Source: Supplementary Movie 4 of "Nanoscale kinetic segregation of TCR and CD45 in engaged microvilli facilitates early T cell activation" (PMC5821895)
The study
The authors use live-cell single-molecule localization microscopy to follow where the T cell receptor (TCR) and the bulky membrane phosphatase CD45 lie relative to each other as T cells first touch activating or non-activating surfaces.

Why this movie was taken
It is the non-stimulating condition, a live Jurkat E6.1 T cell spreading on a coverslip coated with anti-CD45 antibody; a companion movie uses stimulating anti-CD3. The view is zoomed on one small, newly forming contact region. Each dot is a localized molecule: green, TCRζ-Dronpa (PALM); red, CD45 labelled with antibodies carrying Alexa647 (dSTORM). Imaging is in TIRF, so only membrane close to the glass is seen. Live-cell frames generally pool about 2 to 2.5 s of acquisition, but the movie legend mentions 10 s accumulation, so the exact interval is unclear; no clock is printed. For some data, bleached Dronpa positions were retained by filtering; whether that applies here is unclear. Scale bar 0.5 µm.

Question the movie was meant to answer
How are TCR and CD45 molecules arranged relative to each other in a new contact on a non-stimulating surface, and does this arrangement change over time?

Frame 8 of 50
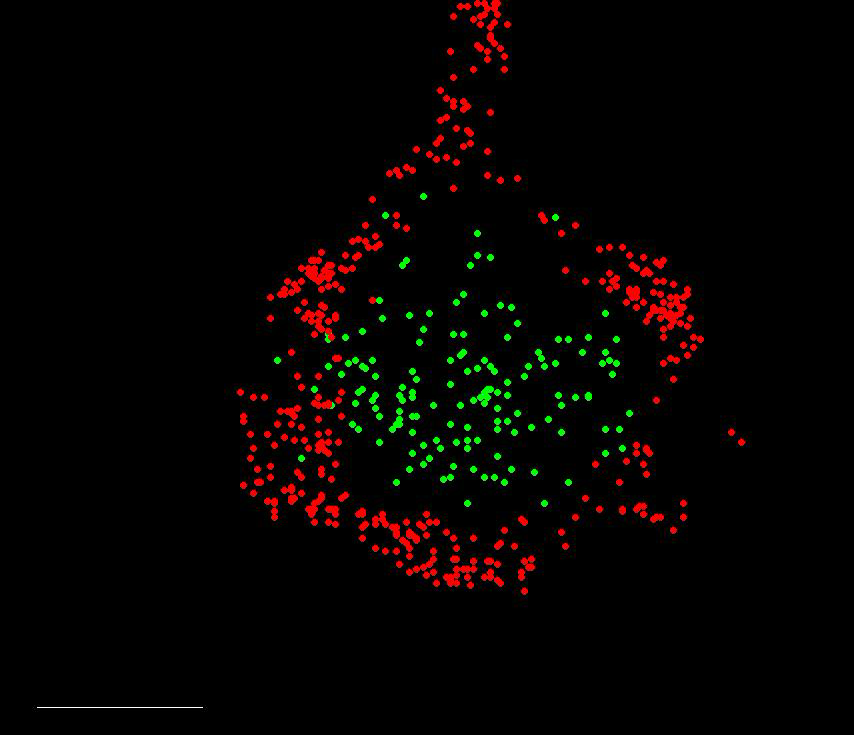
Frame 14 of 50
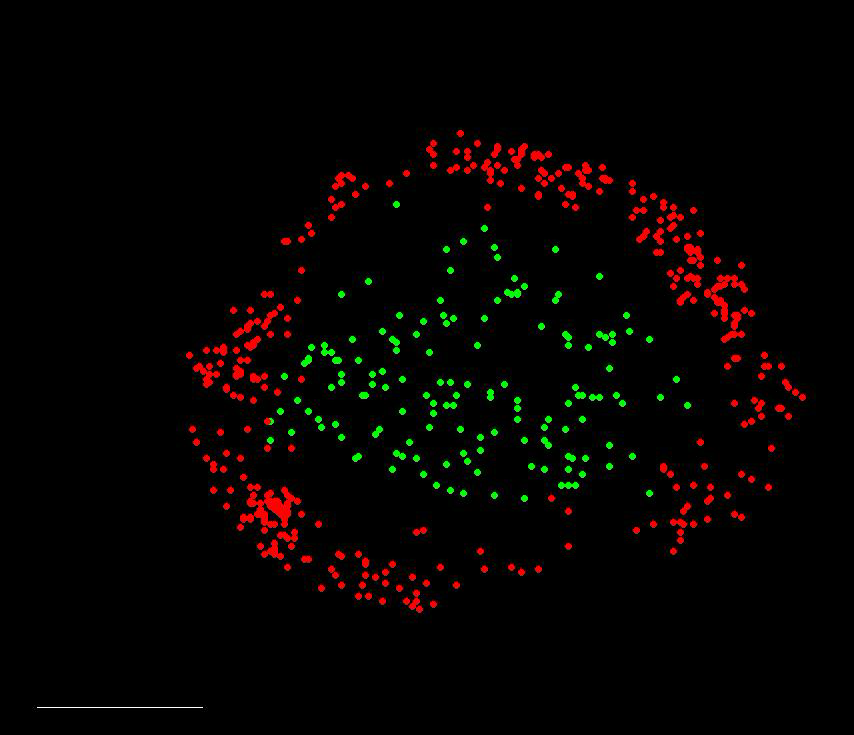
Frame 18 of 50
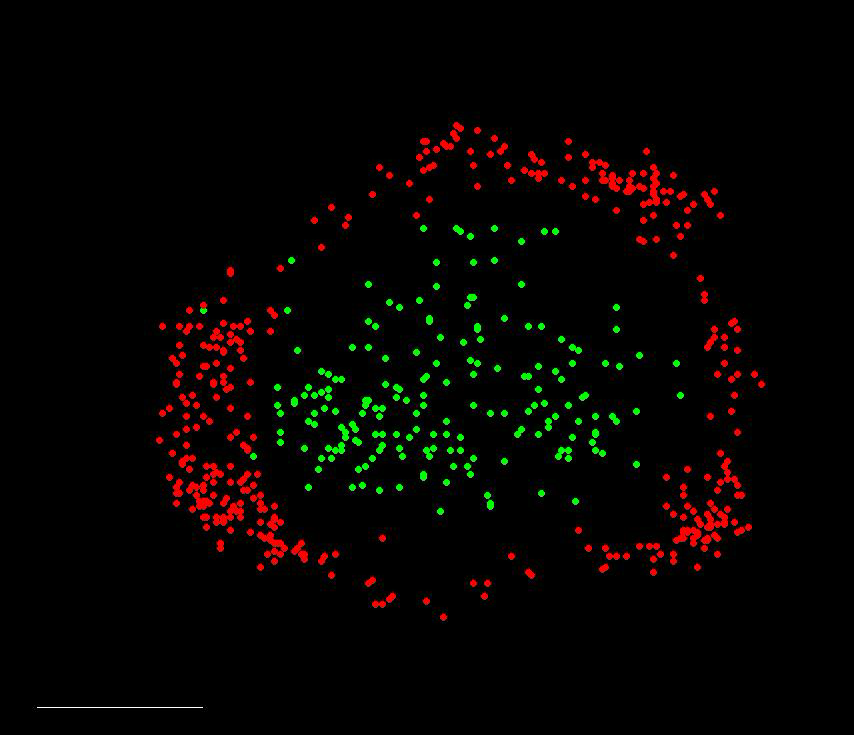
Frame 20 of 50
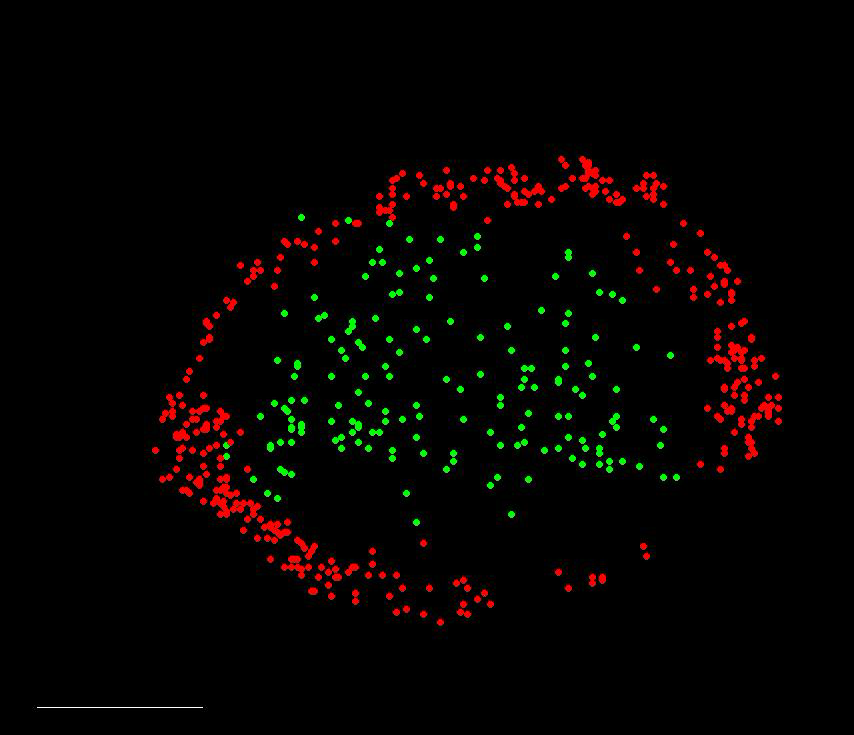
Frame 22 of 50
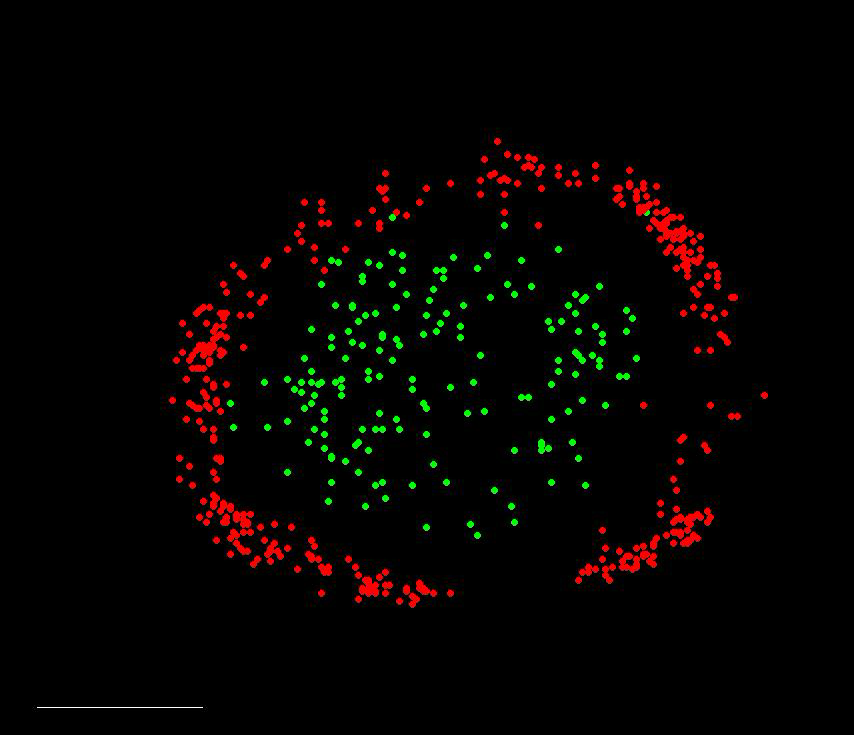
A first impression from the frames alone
A third zone, nearly empty of both proteins, separates TCRζ from CD45. Seen: once the proteins sort, a band of about 0.1 µm by frames 7-8 and about 0.2 µm by frame 14, up to 0.4-0.5 µm on the right flank late, holds few molecules of either. Simple exclusion of CD45 by close contact would let the two populations abut. Inference: TCRζ and CD45 may respond to different membrane heights, a third component (adhesion molecule, other glycoprotein, cortical actin or a steep membrane step) may occupy the band, or membrane there may lie at a distance neither protein favours. Sparse sampling can widen the band but does not easily explain its recurrence around much of the perimeter.

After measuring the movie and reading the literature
Thinned-out band separates T-cell receptors from CD45
In one spreading T-cell contact on a non-stimulating surface, a band roughly 0.15–0.2 µm wide and poor in both T-cell receptors and CD45 opens between them; it is real in that contact, but it is the 'depletion zone' that the source paper itself names, models and plots.

A T cell touching glass coated with anti-CD45 forms a small contact in which TCR and CD45 start mixed and then sort, TCR inside and CD45 in a rim. The first reader noticed that the two do not meet. The decisive test for why, membrane height and other labels in this contact, cannot be run here; the test for whether can.

I recovered the dots and asked if two abutting zones, sampled as sparsely, would look the same. They would not: the gap exceeds that null in 44 of 44 frames from frame 7 on, with or without a colour shift and with a stricter CD45 edge, and in at most 1 of 6 earlier frames. It reaches 188 nm at frame 14 and averages 150-185 nm afterwards. This is one contact.

Several measurements narrow the claim. In 66 of 854 sectors there is no gap, and late on the band almost closes at the top. It is thinned rather than empty: TCR drops to about one-sixth of its inner density, gradually, and the late core holds no more dots in total than the band. A colour shift of about 50 nm evens part of the asymmetry but cannot remove the gap. Carry-over of old TCR positions, which the paper describes, is not seen; the test finds even 5% when injected.

There is no independent repeat. The ring in Movie 2 is the same contact, matching at a constant 18-frame offset in 44 of 44 frames. Yet Movie 2 shows little CD45 in the early frames where this movie shows plenty, so processing differs between them. On anti-CD3 the gap is patchy. In fixed anti-CD45 cells at 4 minutes TCR and CD45 lie close, so the band should not be generalised beyond early contacts.

The source paper reports the band as a central result: it defines a 'depletion zone' without TCR or CD45, shows this contact in Fig. 2a and plots the growth in 2e, plots this example's curve in Fig. 5c and models disk, empty zone and ring in Supp. Fig. 4. A later paper simulates the same blank zone.

On cause, a steep, stiff membrane step is close to the authors' account: their simulated gap vanishes for soft membranes and fits at 25 kBT. But their model imposes a maximal separation and takes TCR positions from data, and their height data are on anti-CD3. Cause is therefore inferred, and a third molecule remains untested. What is left as new is a direct width measurement in one contact.

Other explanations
Sparse sampling of abutting zones: predicts about 25-56 nm; excluded in 44 of 44 frames from 7 on. <3%.
Colour misregistration: as the whole cause <3%, since no shift tried closes the band (lowest-variation shift leaves 177-180 nm) and 44 of 44 frames stay above null when shifted; as part of the left-right asymmetry, about 35%. Beads show overlapping channels (Supp. Fig. 1B, C), which counts against it; no drift correction was applied to live data.
Retained TCR positions (Kalman) lagging a growing rim: the paper says filtering was used for zoomed data. Recurrence of TCR dots is 1.7% against 1.3% chance; the test recovers injected retention of 5, 10 and 30% as 6, 11 and 31%. So retention above a few percent, unmoved, is excluded in the displayed dots. About 4%.
TCR bunching inward with a graded fall-off, rather than a distinct third zone: supported by the gradual TCR profile, internal holes and a late core as thin as the band in total dots. About 45% as a contributor, mainly to the wide right flank.
A third molecule (CD2, integrin, CD43, actin) filling the band: unlabelled, untested; about 15%.
TIRF dimming of a steep membrane strip: untested; about 10%.
Display filtering: Movie 2 shows little or no CD45 at the contact in frames 20-24, which by the 18-frame offset are frames 2-6 here, where CD45 is plentiful. Processing differs between the two movies and affects which CD45 dots are shown; it could thin sparse dots in the band. About 10%.

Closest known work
PMC5821895 (opened): the source and nearest; same contact, band named, modelled and plotted. Left as new: only a direct sector-by-sector width against an abutting null, and its lopsidedness and graded TCR side, in one contact.
PMC11543436 (opened, searched passages): simulates a blank depletion zone without TCR or CD45, width depending on membrane rigidity; no new data on this contact.
PMC8222282 (opened, searched; abstract read): CD45 pre-excluded from microvillus tips, independent of its extracellular domain; a different cause for CD45 loss; no such band found in the passages searched.
PMC10527520 (opened, searched): CAR-CD45 segregation; no empty band in the passages searched.
PMC10036606 and PMC3157351 (abstract only): CD2-stabilised contacts excluding CD45; membrane deformation between short and long complexes.

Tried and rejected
Pair-correlation crossing on real and abutting patterns: no usable crossing with my window, not used. Movie 2 gap: 122-231 nm in six measurable frames; three fail and two (frames 30, 70) are below the null limit because dots merge; the same contact anyway, so dropped as support. Movie 3: CD45-to-TCR nearest distance 192-432 nm against 36-48 nm with shuffled labels, which shows segregation, not an empty band. My first report called Movie 2 only 'probably' the same contact; this is now tested. A weak dot lattice of 26-27 nm is too fine to make the gap.

